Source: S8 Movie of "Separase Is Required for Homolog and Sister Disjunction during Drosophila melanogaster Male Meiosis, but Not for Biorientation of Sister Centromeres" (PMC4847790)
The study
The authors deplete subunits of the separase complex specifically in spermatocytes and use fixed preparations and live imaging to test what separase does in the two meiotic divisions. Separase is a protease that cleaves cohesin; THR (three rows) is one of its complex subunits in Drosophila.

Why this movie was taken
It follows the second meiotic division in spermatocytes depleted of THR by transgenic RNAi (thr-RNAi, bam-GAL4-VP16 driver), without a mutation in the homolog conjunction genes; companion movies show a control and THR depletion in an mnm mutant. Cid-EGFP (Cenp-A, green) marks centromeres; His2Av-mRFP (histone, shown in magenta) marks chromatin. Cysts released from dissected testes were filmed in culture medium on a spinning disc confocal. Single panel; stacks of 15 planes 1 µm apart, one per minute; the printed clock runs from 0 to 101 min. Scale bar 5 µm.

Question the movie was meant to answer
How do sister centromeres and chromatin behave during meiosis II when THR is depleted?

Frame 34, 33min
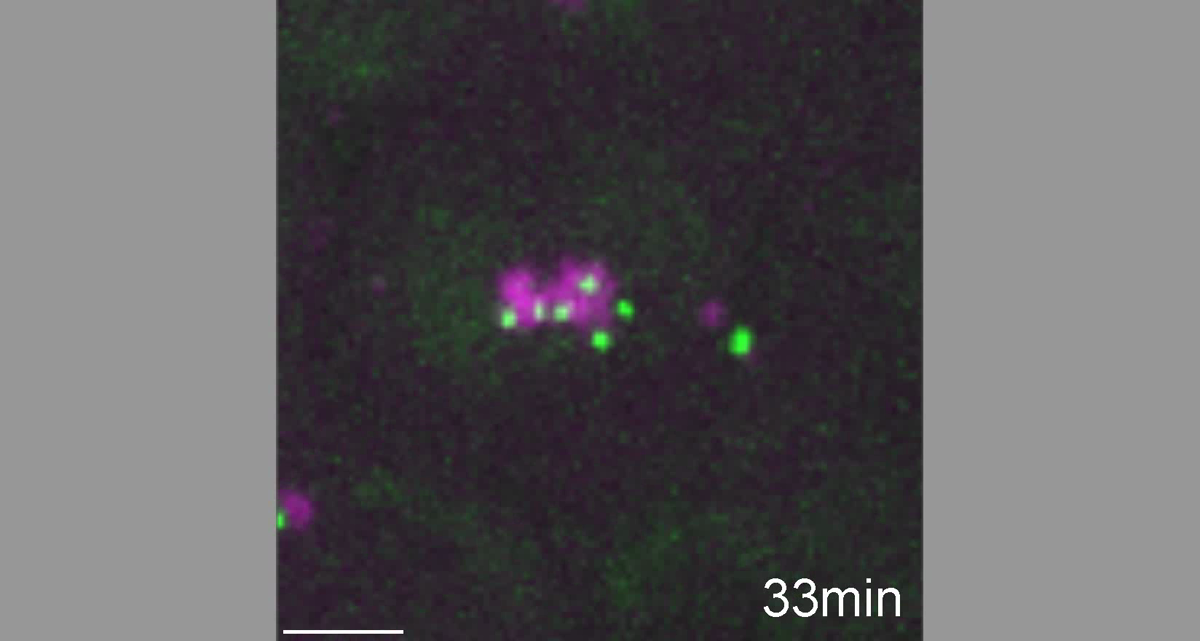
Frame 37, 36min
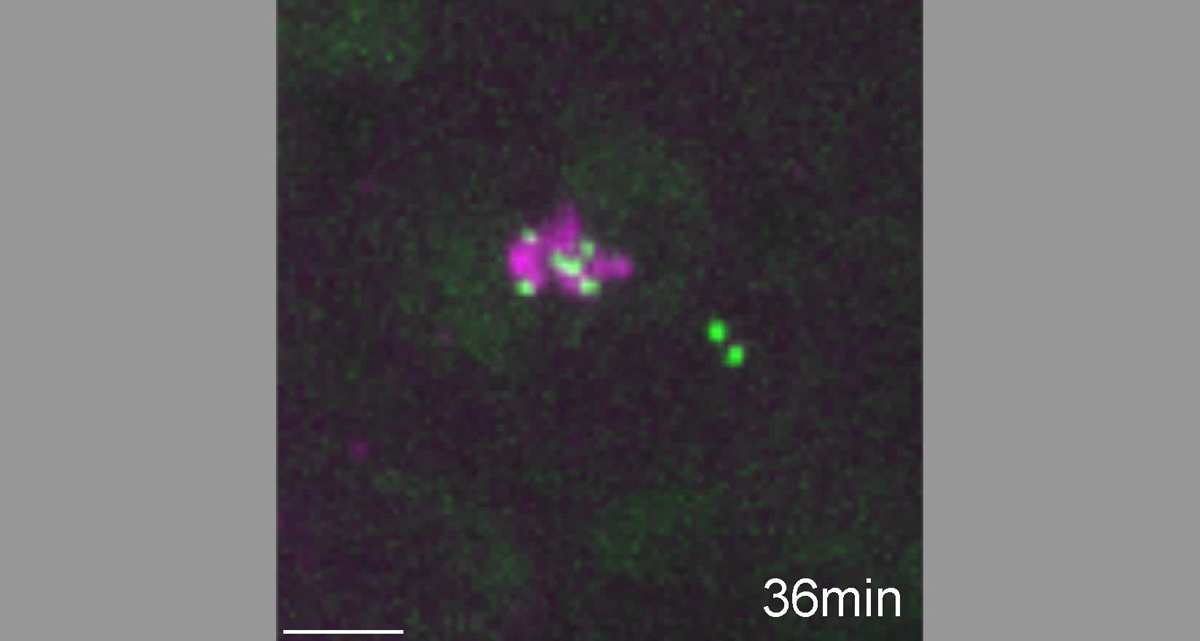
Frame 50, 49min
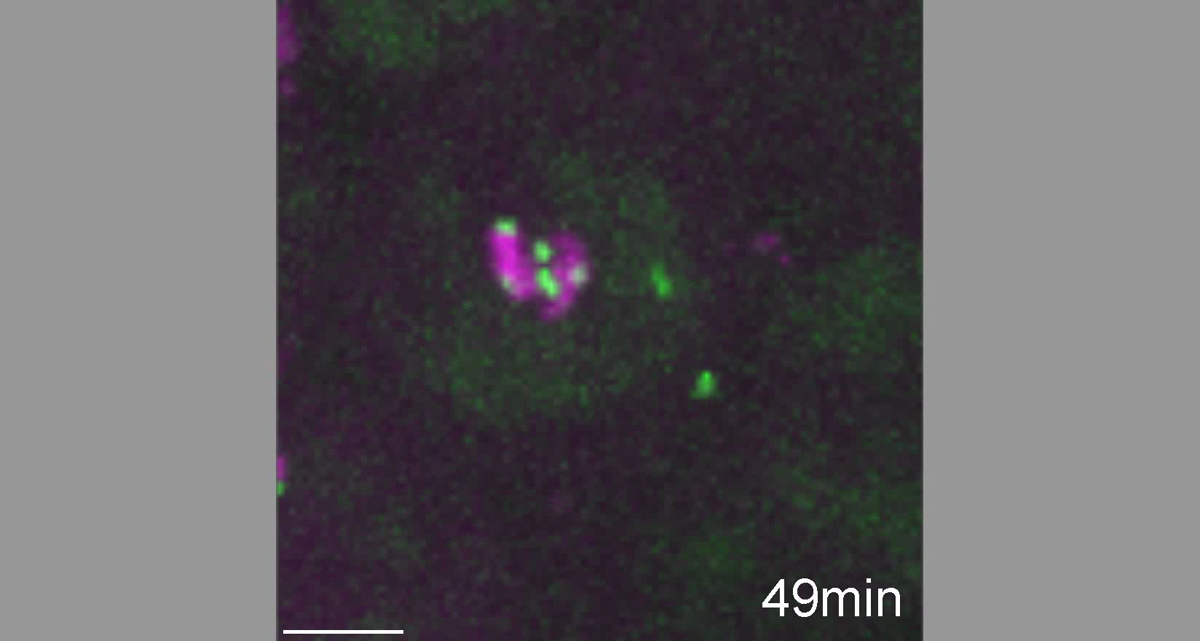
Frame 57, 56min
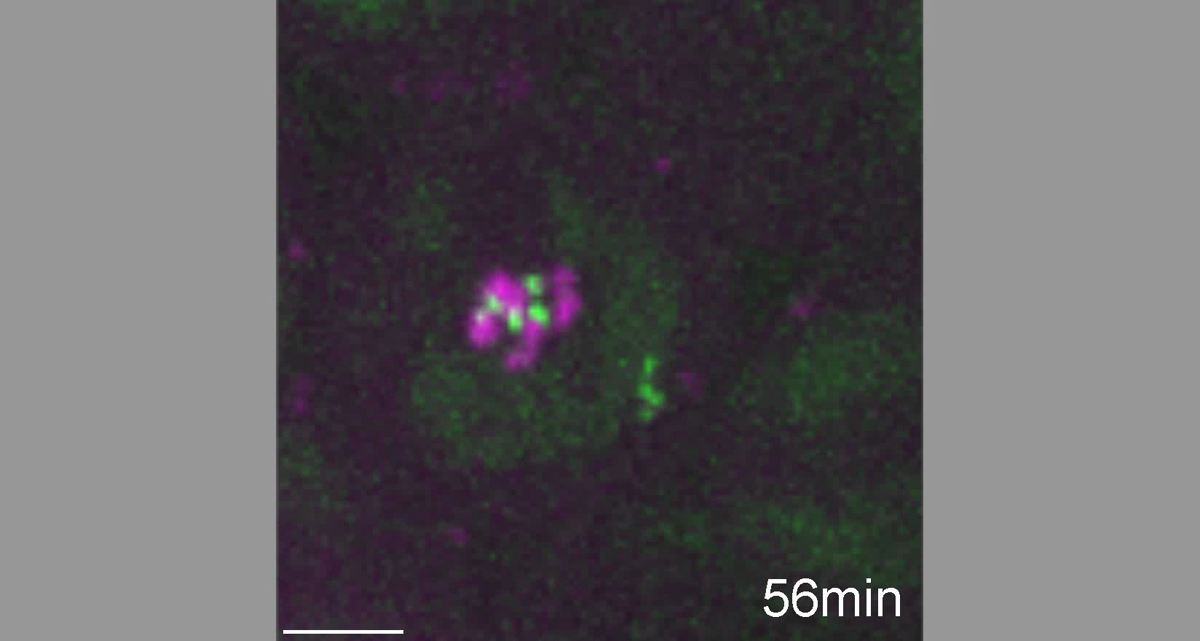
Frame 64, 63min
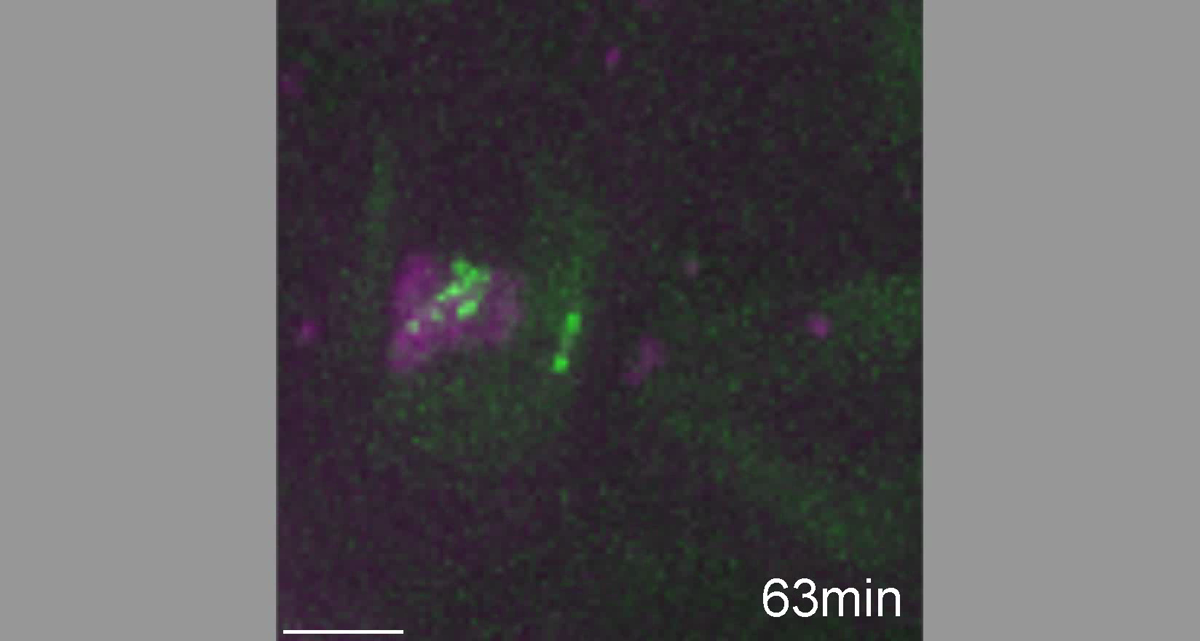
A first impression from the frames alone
Homolog-like pair is stretched to about 6 µm, recoils as each spot becomes a doublet, then re-closes: possible switch from sister co-orientation to sister bi-orientation inside a persistent bivalent. Seen: two compact Cid spots part to about 6 µm by 44-47 min, then come back together. Each elongates from 49-54 min, and about four spots form a chain or cluster at 56-57 min. By 59-60 min there are two compact spots again. If each early spot is an unsplit sister pair, the first phase looks like meiosis I (sisters pulled to one pole, homologs opposed). The recoil would follow when sister kinetochores individualise and attach to opposite poles, so that the pulls on each homolog balance. This would separate sister kinetochore individualisation and bi-orientation from separase-dependent disjunction. The notes treated the recoil and the doublets as separate events; their order and overlap suggest one cause. Alternatives are cohesion fatigue after long tension, residual separase, spindle collapse, or rotation in depth.

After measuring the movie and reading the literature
Paired centromeres part, split, then reunite
In one fly sperm-forming cell lacking a separase partner, two neighbouring centromeres drift about 6 µm apart early in the second division, come back while each splits into what are probably its two sister halves, and close up again; this fits the normal way chromosomes find both spindle poles, and the split stage is already pictured in the source paper.

What could not be tested comes first. The spindle, any link between the two dots and the depth of the stack are not available, so the cause of the movement is inferred. This is one pair in one cell.

The observation holds. Two histone-poor centromere dots from the smaller daughter nucleus stay within 1.5 µm for about 12 minutes, then part smoothly to 6.2 µm by frame 47 and come back. The upper dot lengthens from frames 49-50, though it shortens again briefly at 51. The lower lengthens clearly at 53-55. By frames 58-59 four dots are resolved. Total light changes little, 101-118 for most frames before and 87-106 during, though single dots are uneven. From frame 60 there are two dots again; they spread to about 2.5 µm and merge by frame 66.

The interpretation is partly supported. That each early dot is an unsplit sister pair which later bi-orients is the paper's own conclusion, and Fig 4A appears to show this very cell with two dots and then a chain of about four. The legend implies that the pair lies in the other daughter cell, so it is probably not an outlier on the main spindle.

That the parting is tension across a surviving bivalent is not shown. No strand is visible at full stretch. SNM persists after THR depletion, but the published prometaphase II cell has one spot on the main DNA and none visible on its small DNA pieces. The two dots split at different times, and the earlier one returns further. Unlinked chromosomes also scatter along the prometaphase II spindle in thr-RNAi mnm cells. In normal cells dyads jump poleward, then bi-orient and congress. Two separate dyads doing this is the simplest reading.

Some results go against my reading. The control S7 dot strays at most 3.2 µm, its identity is assumed across the splitting step, and it is not perfectly round beforehand. S9 gave no dot to follow. The parting and return took about 20 minutes, longer than the roughly 7 minutes reported for normal bi-orientation. The pair remains together to the end, which a link would explain. A thin unlabelled tether, as in fly oocytes, is not excluded.

The nearest paper is PMC5957430; what remains new is a single example of an undivided pair parting and returning. Filming Cid with tubulin and a conjunction marker, with and without mnm, would decide.

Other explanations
(a) A persistent bivalent switching from homolog to sister bi-orientation (the first reader's idea), about 13%. For: conjunction protein SNM persists through meiosis II after THR depletion, and the pair returns and stays together. Against: S3 Fig shows one SNM spot on the main DNA in the prometaphase II cell and none visible on its small DNA pieces; chromosome 4 kinetochore separation in metaphase I is about half that of other bivalents; no strand seen; splitting is asynchronous. Asynchrony alone does not exclude it, because the first homolog to bi-orient would also unbalance a bivalent. A thin unlabelled tether is not excluded.
(b) Cohesion fatigue, about 4%: the sisters rejoin, and splitting follows rather than precedes the maximum.
(c) Residual separase, about 4%: sisters do not stay apart; release of homologs in meiosis I is possible.
(d) Spindle collapse as the cause of recoil, about 4%: the main cell is still condensed at frames 48-55, but the pair's own spindle is not visible.
(e) Rotation in depth, about 3% as the whole cause: it cannot turn two dots into four, but it may alter distances and explain the unequal brightness (upper 64-75, lower 34-50 at frames 44-49).
(f) Four different chromosomes, about 2%: total light and the final eight dots (3+3+2) argue against it.
Dots at frames 60-65 are ambiguous: two re-closed homologs, or one sister of each homolog at each end.

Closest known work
PMC5957430 (opened, long passages) is nearest: in normal meiosis II, closely spaced sisters jump poleward, bi-orient and congress; sisters of bi-oriented univalents in mnm mutants reunite elastically. Same dyad behaviour; differs in having active separase and, in meiosis II, separated homologs.
PMC4847790 (source, opened): same movie and the same sister splitting and re-coalescence; no homolog-scale parting found.
PMC2615114 (opened by keyword): achiasmate homologs in oocytes move to opposite half-spindles and rejoin, joined by threads; meiosis I, female.
PMC7529252 (opened by keyword): uno null univalents bi-orient normally in meiosis II; no link.
PMC8629431 (opened by keyword): in mouse oocytes separase activity in meiosis I is needed for conversion to bi-orientation, unlike the fly.
Left as new: one example of an undivided pair parting and returning in meiosis II without THR. Grasshopper studies were seen only as cited (a check did not find them).

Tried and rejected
One adaptive threshold lost a dot at frames 48-51 and merged the pair with the main mass after 66; those rows were replaced from per-frame centres, and post-66 distances are not used. Peak counts at frames 56-57 are not used as dot counts. The tether test found nothing, but no known tether was available to prove it could, so it counts weakly. A search in S9 for an off-chromatin dot gave none that could be followed. S6 and S2 were only surveyed; S2 shows scattered clumps in meiosis II but has no centromere marker.

